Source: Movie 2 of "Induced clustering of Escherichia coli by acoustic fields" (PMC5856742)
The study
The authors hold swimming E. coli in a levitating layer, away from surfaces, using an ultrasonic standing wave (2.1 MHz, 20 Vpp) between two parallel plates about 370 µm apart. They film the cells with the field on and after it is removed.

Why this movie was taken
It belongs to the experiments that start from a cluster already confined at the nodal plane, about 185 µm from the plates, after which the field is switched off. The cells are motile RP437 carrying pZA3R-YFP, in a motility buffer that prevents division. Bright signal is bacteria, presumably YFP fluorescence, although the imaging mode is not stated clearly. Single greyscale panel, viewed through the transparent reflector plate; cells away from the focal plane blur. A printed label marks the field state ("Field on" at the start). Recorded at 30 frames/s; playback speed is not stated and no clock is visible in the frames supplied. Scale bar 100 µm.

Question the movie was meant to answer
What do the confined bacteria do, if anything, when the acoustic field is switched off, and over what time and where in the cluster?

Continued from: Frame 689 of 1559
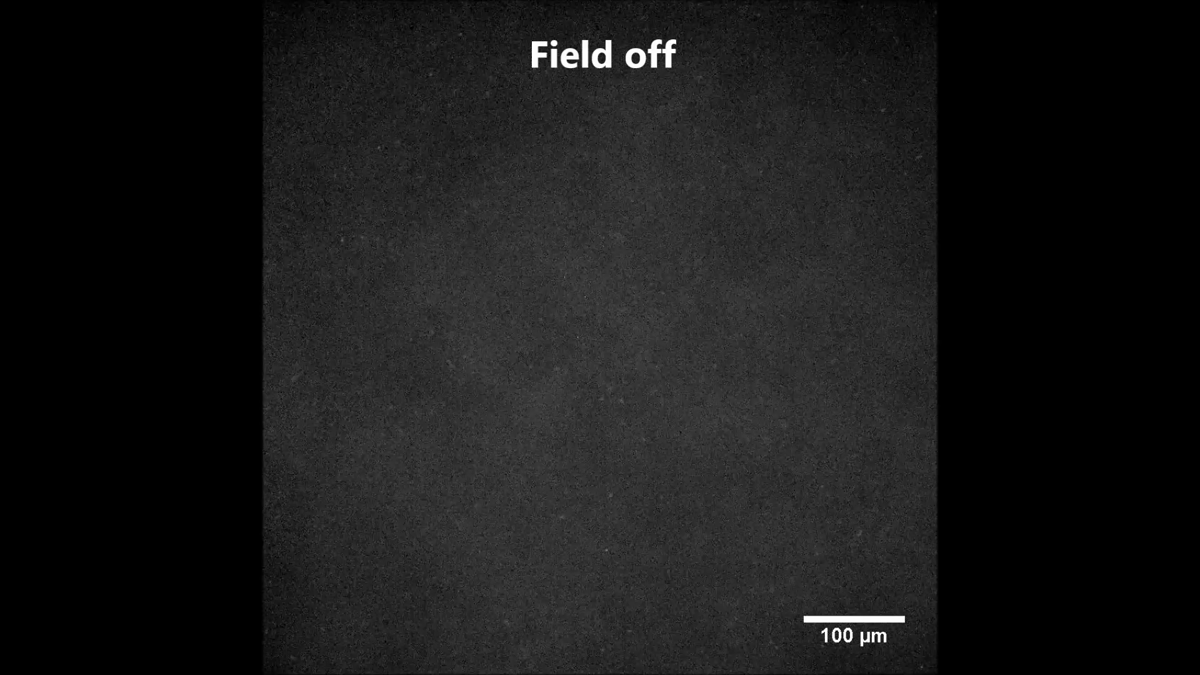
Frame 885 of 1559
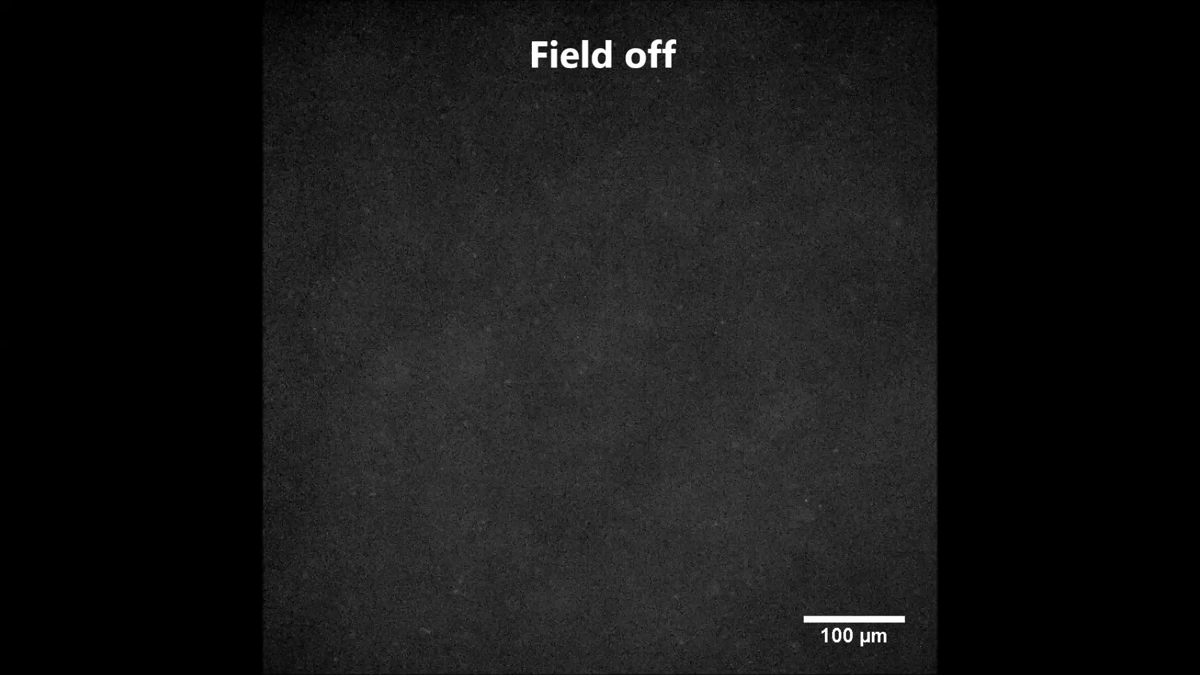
The bacteria stay dispersed with no trapped layer re-forming, but the suspension is not simply becoming more uniform. The sparser lower-left region, still visible around frame 754, largely fills in by about frame 820, while the upper part of the view becomes slightly sparser. Faint dense patches roughly 50–80 µm wide emerge left of centre and near the middle and are still there at frame 885, with another toward the right flank.

Their contrast is very low, yet their positions recur over about 65 frames, which noise would not explain. Random swimming should erase patches this small within seconds, so their appearance suggests weak flow still redistributing cells, or denser material moving closer to focus. This qualifies my reading that collective motion was dying away: it has weakened greatly, but probably not stopped. Below the density needed for pusher-driven stirring, sinking plumes would be one plausible driver, though local density cannot be measured here. Scattered sharp cells still occupy the focal plane, without visible adhesion.

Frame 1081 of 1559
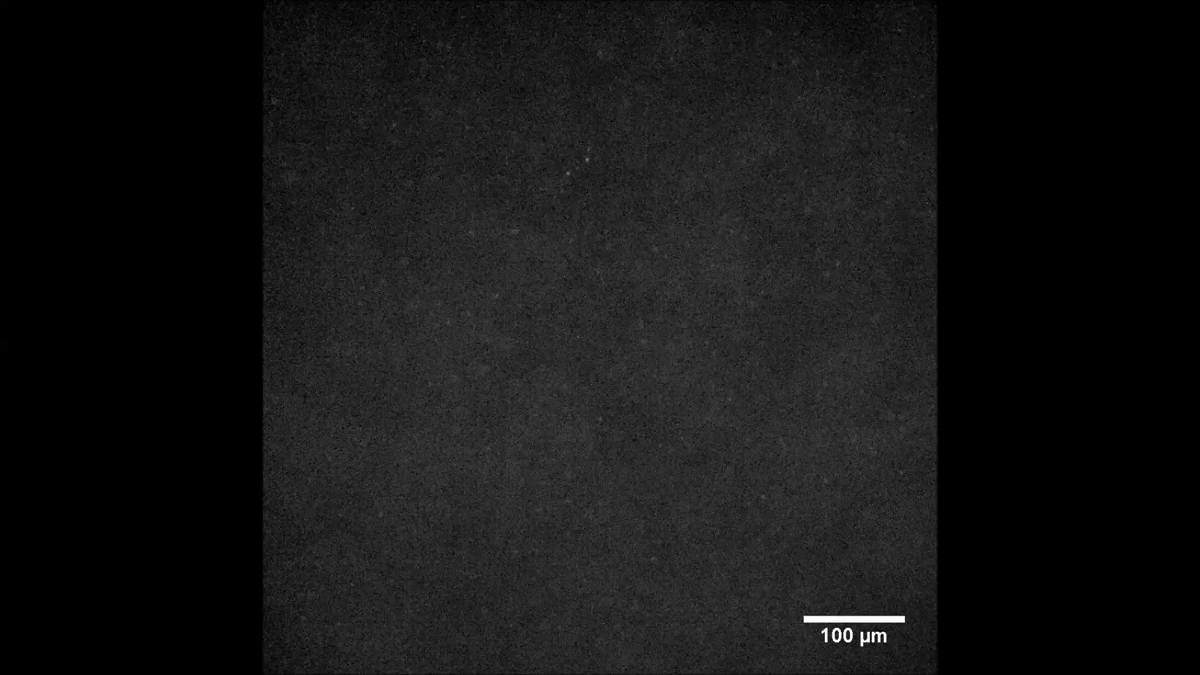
The bacteria remain a dilute, freely mixing suspension, and what is left of the patchiness is weak and broad. The small patches I noted at frame 885 do not last: the one left of centre fades by about frame 950, another faint dense region beside a sparser gap appears toward the lower left near frame 983, and by frame 1016 this too has softened. Afterwards only a broad gradient remains, sparser toward the top. This fits swimming blurring small differences while very weak flow still rearranges larger ones.

One bright object near the centre sharpens by frame 950, shifting only about 5 µm, then disappears. A similar one is within about 10 µm of that spot at frame 1016. If it is the same one, it is probably a weakly motile cell or small clump moving mainly in depth, so lateral flow there must be slow.

The "Field off" label disappears by frame 1016, so the field state is no longer stated. With no layer re-forming at the focal plane, there is no sign yet of renewed trapping.

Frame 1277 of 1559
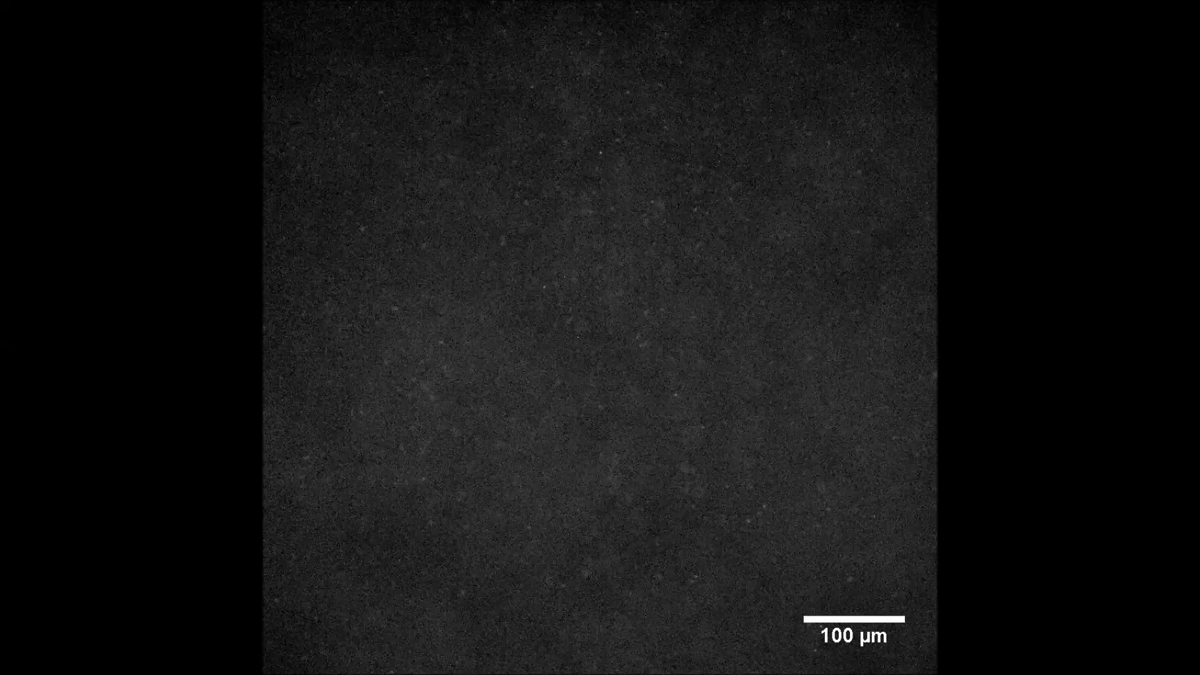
The bacteria remain a dilute suspension, and its coarse pattern is close to steady over these roughly 6.5 s, if playback is real-time. The broad gradient, sparser toward the top, persists. A faint depleted patch on the upper right flank recurs from about frame 1179 to 1244, then softens by frame 1277. That is consistent with very weak flow on top of random swimming, but its contrast is too low to identify the driver.

More cells can now be resolved: their number in the focal plane rises by about half, in all parts of the view, while the haze barely dims. The cells may be evening out through depth, although a slow shift of focus would look the same. The cells that can be followed from frame to frame move at a median of about 20 µm/s around frame 1201, normal for *E. coli*, so the bacteria are very probably still swimming. Too few neighbours can be followed together to exclude some shared drift. No layer re-forms at the former nodal plane, so there is still no sign of renewed trapping or lasting adhesion.

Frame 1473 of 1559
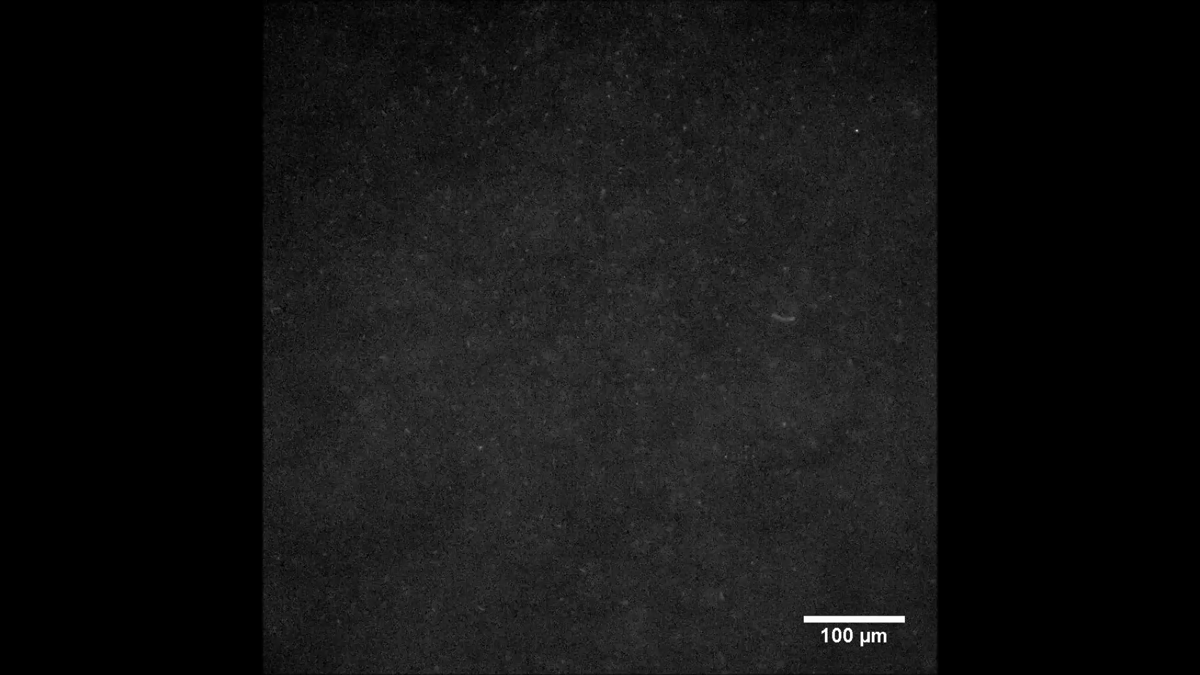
The bacteria stay dispersed and actively swimming. Cells that can be followed move at a median of about 18 µm/s if playback is real-time, and neighbours head in unrelated directions, so a shared current is not carrying them. One unusually long cell stands out. It is about 22 µm long, roughly ten times a normal cell, so it is probably a filamentous *E. coli* that grew without dividing before it entered the non-growth buffer. It enters at the right edge near frame 1285 and from frame 1310 covers about 140 µm inward along a nearly straight path by frame 1473, a steady 26 µm/s or so. The ordinary cells around it show no matching drift, so it is swimming. Its bend flips between views, as expected if a curved body rolls against its flagella, and it shows no reversal or abrupt turn. In other work, antibiotic-elongated *E. coli* over 20 µm long average only about 7 µm/s and alternate short runs with stops or reversals (PMC5435708), so this one is unusually fast and persistent.

Elsewhere the faint broad gradient persists. The number of resolved cells keeps rising, nearly doubling over this interval, across the view but most toward the sparser top and middle. The haze falls too little to explain this, so cells may be redistributing in depth or the focus may be shifting. No layer re-forms.

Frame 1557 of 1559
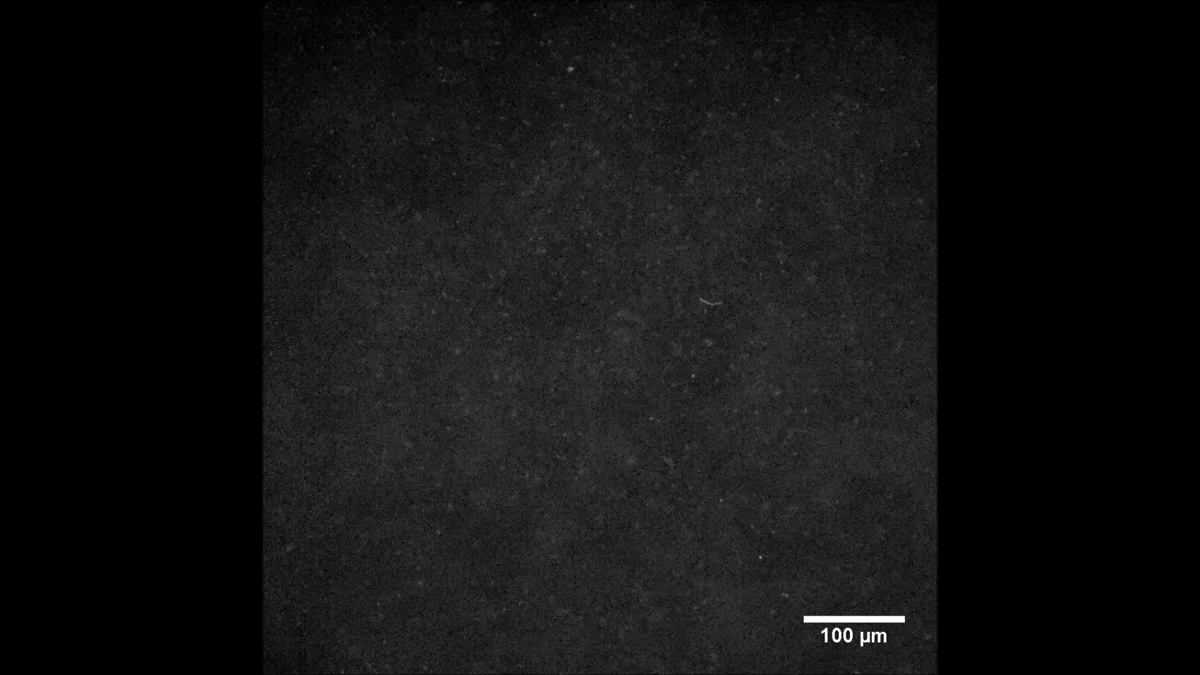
The bacteria end the movie as a dilute suspension of active swimmers, and the long cell strengthens that reading. It advances lengthwise in even steps for another 75 µm or so, making about 215 µm since frame 1310 without a visible stop or reversal. If playback is real-time, it has held about 26 µm/s for 8 s, much longer than the roughly 1 s run typical of normal *E. coli*. Poor tumbling alone does not predict this, because in other work filaments still interrupt their runs with stops or reversals (PMC5435708). This cell may therefore be one whose motors rarely switch, though a single cell cannot show why. Its bend flips from side to side regularly, about three times a second, or faster if the 0.1 s sampling hides extra turns. This is probably a curved body rolling against its flagella; passive drift would not readily explain both the rolling and the lengthwise travel, and ordinary cells nearby swim at about 18 µm/s in unrelated directions.

Other sharp cells keep changing, and more of them are in focus than at any time since the layer dispersed. The faint gradient persists and no layer re-forms. Release therefore led to rapid patterning, stirring in depth, then dispersal; whether pusher flow or sinking dominated the early phase cannot be read from this view alone.

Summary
The acoustic trap holds motile *E. coli* as a dense layer at the pressure node. With the field on, the bacteria form one smooth, graded cluster roughly 650 µm across, yet its fine texture is renewed within about 0.1 s, so the cells keep moving while confined. Times assume real-time playback, which the late cells support: their median speed is about 18 µm/s, normal for *E. coli*. The field-off label appears at about 3.4 s (frames 100–103), and bands and depleted patches are already forming in core and rim together. Contrast peaks about 0.4 s later. Cells then leave the focal plane, core first and rim last, and by 5.1 s (frame 153) most are out of focus while the footprint has widened only locally. Lobed fronts spread outward as packets stretch, merge and fade. By about 14 s no sharp cluster boundary remains in view. The bacteria stay dispersed to 52 s, with weak gradients and no re-formed layer. The sequence suggests that flow, probably driven by collective swimming, moves cells first, and that individual swimming and dilution then smooth the population.

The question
The movie answers this largely. The released bacteria do not simply diffuse away from the edge. The whole layer patterns at once (frames 103–109), rim lobes deepen (by 118), cells mix through depth (109–153), and the population spreads sideways (about 140–297) until the boundary is lost (about 428). Patterning takes under half a second and dispersal about 11 s.

The cause is not proved. Early transport outpaces solo swimming, favouring flow. Companion movies lean toward swimming-driven flow. In Movie 4, a cluster whose cells barely move loses focus almost as a flat sheet over seconds, with little new patterning for the first 2–3 s. In Movie 3, another motile cluster mottles only weakly, about 1 s after release, and stays in focus as it spreads, so crowding may matter. Neither is a matched control, because density and clumping probably differ, so sinking is not excluded.

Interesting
First, the patterns change from bands tens of micrometres apart to patches about 100 µm wide. In dense *E. coli* suspensions, eddy size follows channel height (PMC6877613), so the scale may grow as the layer thickens; confidence is moderate for the change, low for the cause, because defocus broadens patches. Side-view imaging of motile and paralysed (*motA*-deleted) cells, with and without density-matched buffer, would test it.

Second, a probable filament about 22 µm long travels about 215 µm at 26 µm/s without a visible stop or reversal (frames 1310–1557), while its bend flips about three times a second. Nearby cells show no matching drift, so I am confident that it swims. It is faster and steadier than published antibiotic-elongated cells, which average about 7 µm/s beyond 20 µm and run, stop or reverse (PMC5435708). Rare motor switching could explain it, with low confidence. Flagellar labelling, faster imaging and cephalexin-elongated cells of this strain would test it.

Third, faint 50–80 µm patches appear late (about frames 820–885), after patterns had faded, and the number of resolvable cells rises more than threefold from frame 1081 to the end while the haze changes little. Weak flow may persist, and cells may be evening out through depth, but a focus shift would mimic the latter; confidence is low. Tracer beads and longer, volumetric recordings would test both.

